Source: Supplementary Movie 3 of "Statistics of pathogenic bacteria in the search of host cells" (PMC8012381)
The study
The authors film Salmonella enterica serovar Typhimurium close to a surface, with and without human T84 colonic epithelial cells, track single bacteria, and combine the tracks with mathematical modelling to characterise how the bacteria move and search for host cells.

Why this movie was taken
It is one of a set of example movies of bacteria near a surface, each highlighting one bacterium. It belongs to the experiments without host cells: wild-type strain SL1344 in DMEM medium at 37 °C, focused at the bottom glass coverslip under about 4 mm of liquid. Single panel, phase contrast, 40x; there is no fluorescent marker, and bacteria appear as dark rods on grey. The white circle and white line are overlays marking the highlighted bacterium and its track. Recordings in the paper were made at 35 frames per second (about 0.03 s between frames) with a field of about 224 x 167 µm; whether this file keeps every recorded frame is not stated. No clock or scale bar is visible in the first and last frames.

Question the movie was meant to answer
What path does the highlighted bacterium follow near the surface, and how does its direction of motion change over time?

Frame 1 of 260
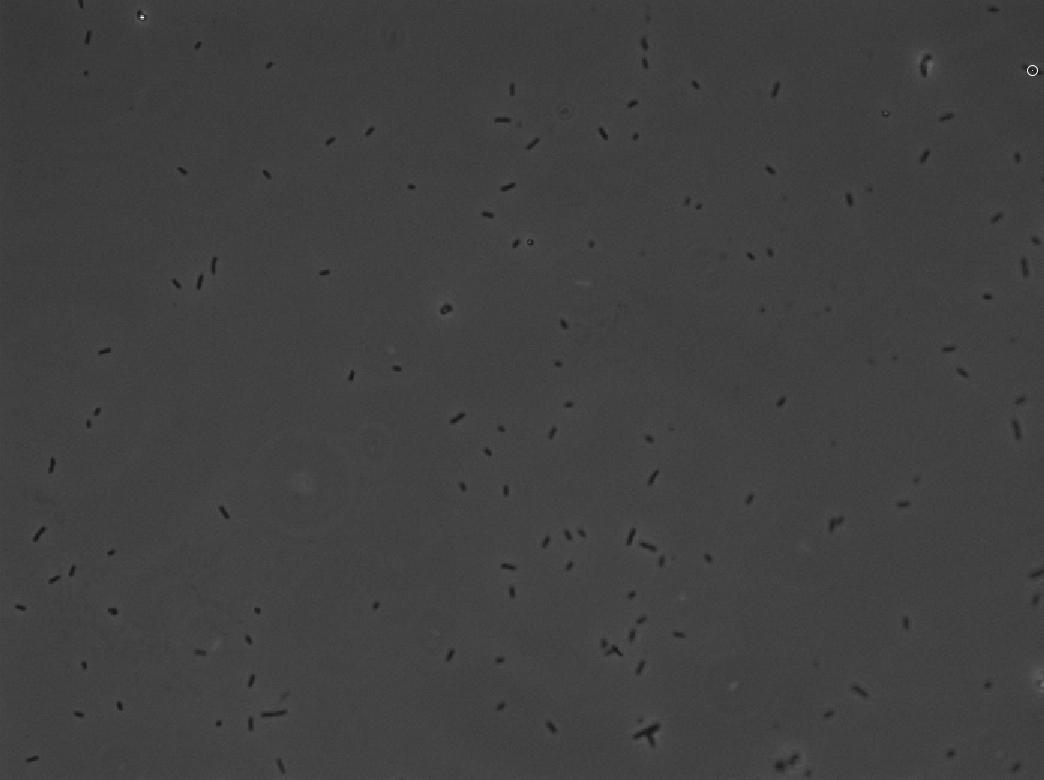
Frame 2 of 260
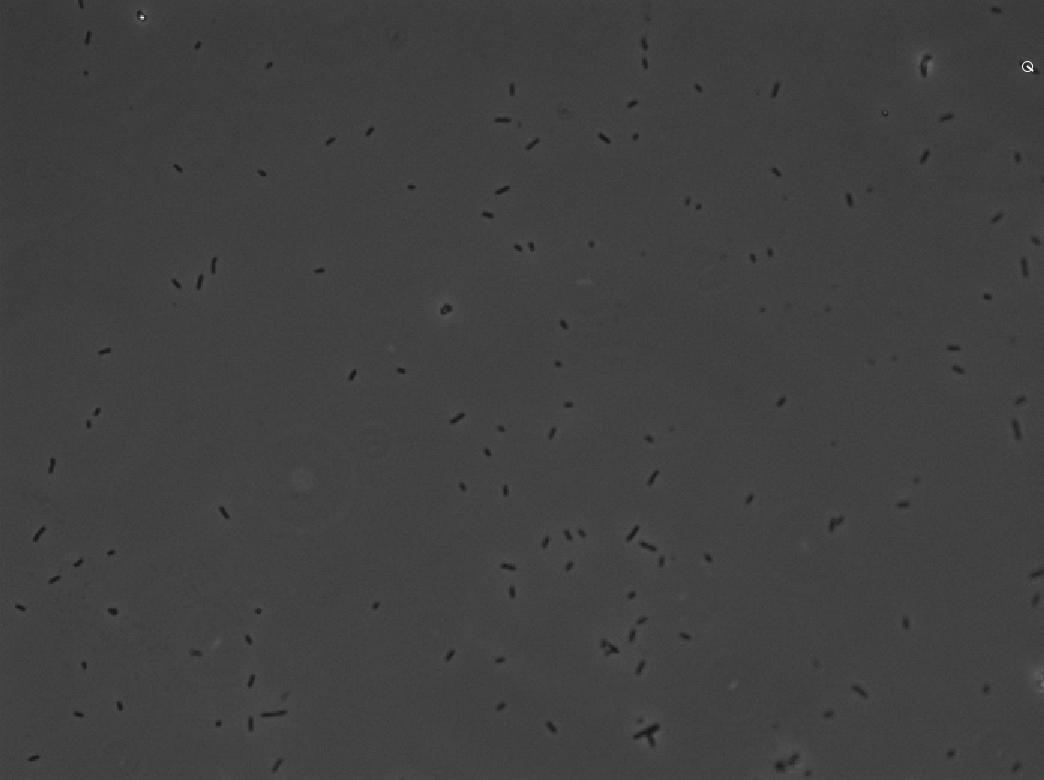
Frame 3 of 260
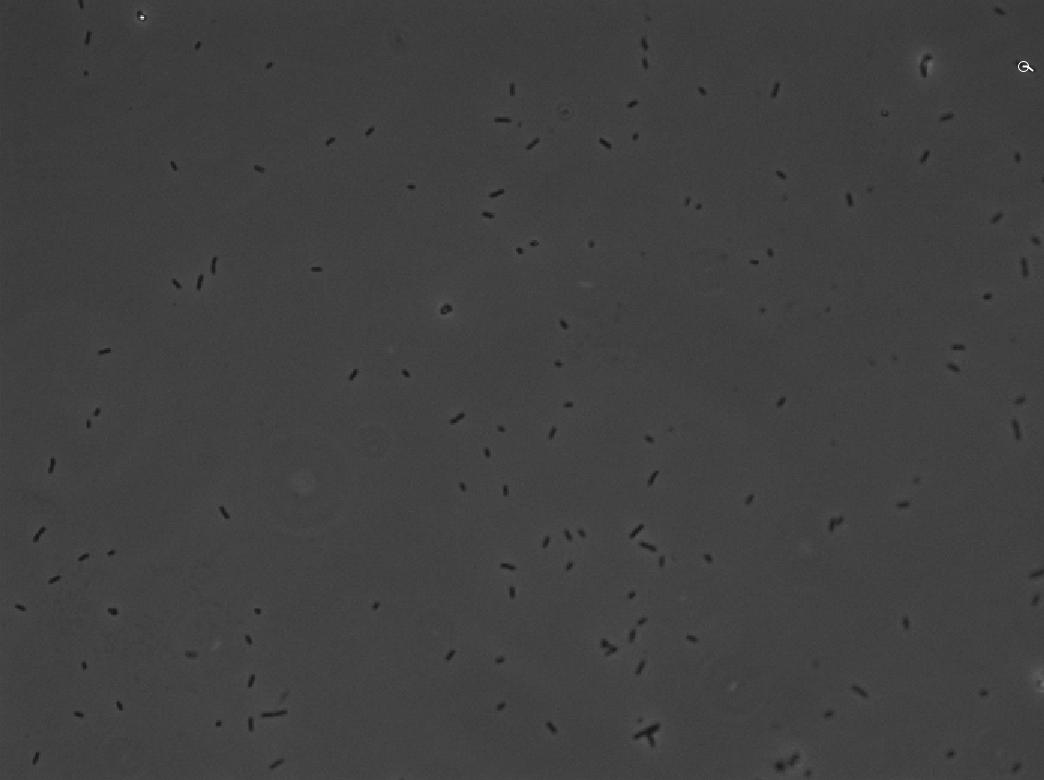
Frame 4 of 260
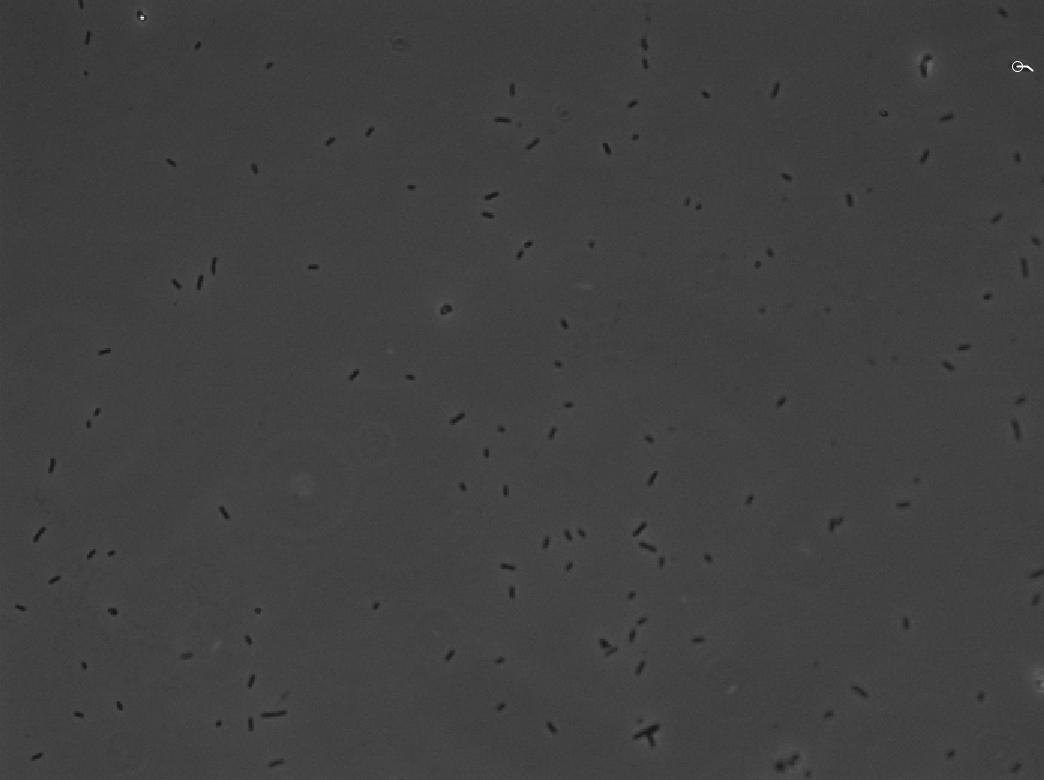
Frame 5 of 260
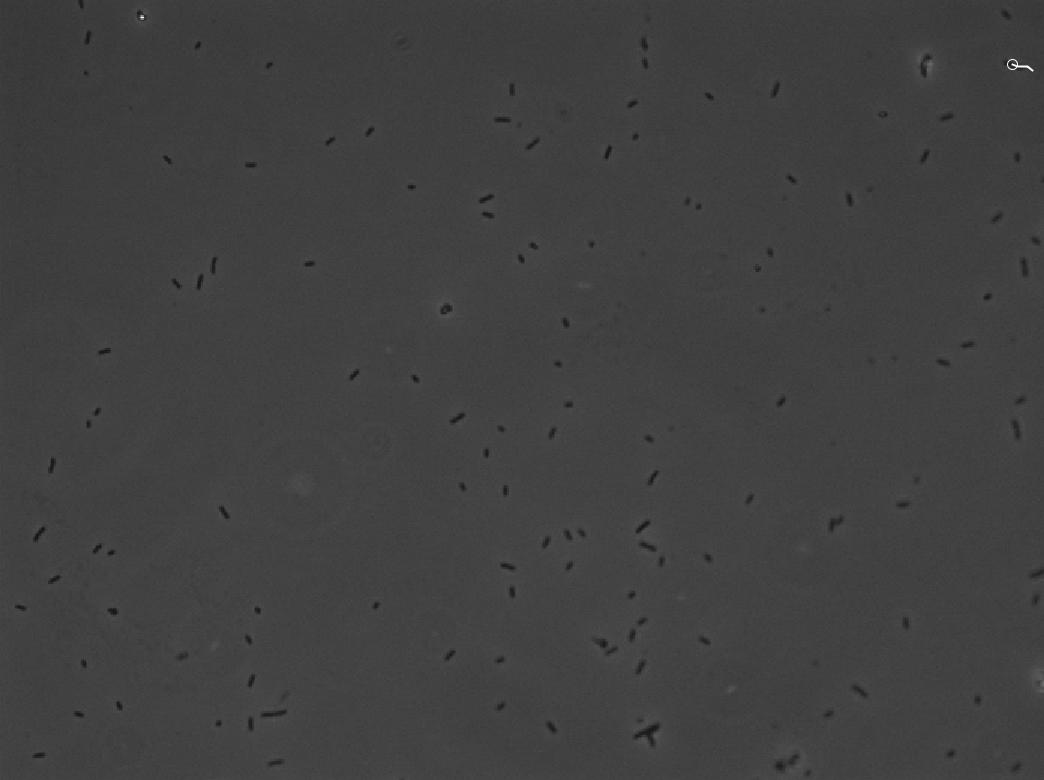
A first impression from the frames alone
A cell resting at one spot appears to take off and run along a right-hand arc. In frames 1-8 this rod stays within about 1 µm of one place. By frame 15 the site is empty, and a similar rod is about 7 µm away. In later sheets it can be linked along a rightward arc that turns from across the field to down it, at about 1 µm per frame. If the links are right, a surface-held cell released and reached full swimming speed within about seven frames (about 0.2 s if every frame is kept). The notes treat stationary cells as a stuck class, but this suggests some attachments are brief pauses. For a pathogen, stop-and-release could be part of near-surface search. The cause is not shown; breaking of a flagellar tether or bundle re-formation after a pause are guesses.

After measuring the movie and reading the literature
A resting Salmonella restarts at full speed
A Salmonella cell resting on glass leaves its spot and is swimming at full speed within one or two video frames, one of six such restarts timed here and a behaviour already described for this bacterium.

What could not be tested comes first: this rod's arrival is before the film, flagella are invisible, and there are no cheY or adhesin mutants. So attachment, and what ends it, are inferred.

The observation itself is right. A short, isolated Salmonella rod sits at one place in frames 1-8, leaves between frames 8 and 9, and runs along a clockwise arc. Every frame was inspected; no other cell enters and contrast holds, so the reader's refutation fails. The step 8->9 is already 32 µm/s, against a steady 38-41 µm/s.

The fast restart was then timed in every release that could be followed frame by frame: 6 of 6 rose from under a quarter to over three quarters of steady speed in one or two frames. A clean start from rest is narrower: 2 of 6. The other four, including this rod, crept or moved in bursts beforehand.

Complete stop-and-go cycles number five: two in this movie, one in Movie 2 (the same field), two in Movie 1. Three more cells, this rod among them, were seen only to leave. These counts cover wild-type cells on one kind of glass in two fields, and are not a rate.

Several measurements weaken the reading for this rod. After frame 3, three of its steps are clearly larger than 98.6% of stuck-cell steps, and the body turns about 70 degrees as it leaves. Its stillness in frames 1-3 is two steps, and a loosely held object passes the same test half the time. A tumble or motor pause of at least 0.23 s therefore remains a serious rival (about 40%). A scan of 65 swimmer tracks found no brief pauses, but it had no positive control, so it hardly counts against that rival.

The source paper mentions transient adhesion in its introduction and calls adhesion on glass detrimental for this bacterium. Figs 1-3 and Supplementary Figs 1-3 plot swimming tracks only; I found no stops or dwell times.

The behaviour is already published: Misselwitz and colleagues (PMC3406100) describe landing, near-surface swimming, transient stopping and take-off in S. Typhimurium, with curved tracks on glass. What is left is a restart time of one or two frames in six cells. A benefit for search is not tested. I score it as correctly seen and already known.

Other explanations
1) A tumble or motor pause without attachment (about 40% for this rod): SL1344 is described as a tumbling strain, the rest seen is only 0.23 s, the rod creeps in frames 3-8 and turns about 70 degrees on leaving. Against: the paper notes tumbles are strongly suppressed near surfaces, and a scan of 65 swimmer tracks (5,148 steps) found 0 brief pauses of 2-12 steps. That zero carries little weight: the scan had no positive control and the tracker may break at pauses. The rival fits poorly with sibling stops of 0.5-3.9 s (longest two left-censored).
2) Tracking swap, or swimmer from elsewhere (<1%): excluded by every-frame crops.
3) Loss of focus or contrast (<1%): steady area and length.
4) Knocked loose by a passing cell (<3%): none near in frames 1-9. One such case was seen elsewhere, (119,705) near frame 40, and is not counted as a release.
5) Splice or dropped frames (<2%): frame differences flat over frames 1-20, neighbouring stuck cell fixed.

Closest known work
Nearest: PMC3406100 (opened). S. Typhimurium near-surface swimming in four stages: landing, swimming, stopping (at least 0.3 s at one spot) and take-off. On host cells, the number of stops was unchanged without type 1 fimbriae and TTSS-1. Swimming is about 30 µm/s on glass and cells, with right-handed curved tracks on glass; glass swimming times were counted excluding intermittent stops. Same: species, stop then resume, speed, curved path. Differs: the stop statistics are on cells, and the Fig. 3D,E movies ran at 10 frames/s. What is left as new is only the restart time of 1-2 frames in 6 cells on glass.
PMC8755817 (opened): cites the four-stage model and Ipiña et al.'s short stops ('transient adhesion events') of E. coli O157:H7 near glass; the Ipiña paper itself was not found.
PMC9325389 (opened): S. Typhimurium swimming on glass; no stop-release measurement in the passages read.
PMC5491521 (abstract only): reversible tethers in bacterial adhesion.

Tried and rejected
The described rod was picked out among several candidates by distance, frame-15 position and arc. A second stop near frame 100 was rejected as a tracker swap. Movie 2 shares the field but no frames; order and gap are unknown, so its empty site in all 200 frames does not fix the dwell time. The first Movie 1 scan used too high a threshold (6 sites) and was rerun, where most candidates were the drawn track. (879,117), (84,664), (21,612) and (912,754) are drifts or shifts, not releases. The stillness test in frames 1-3 was kept only as weak evidence after calibration on passive objects. The first version's claim of a step-like restart in general was narrowed to 2 clean cases of 6.

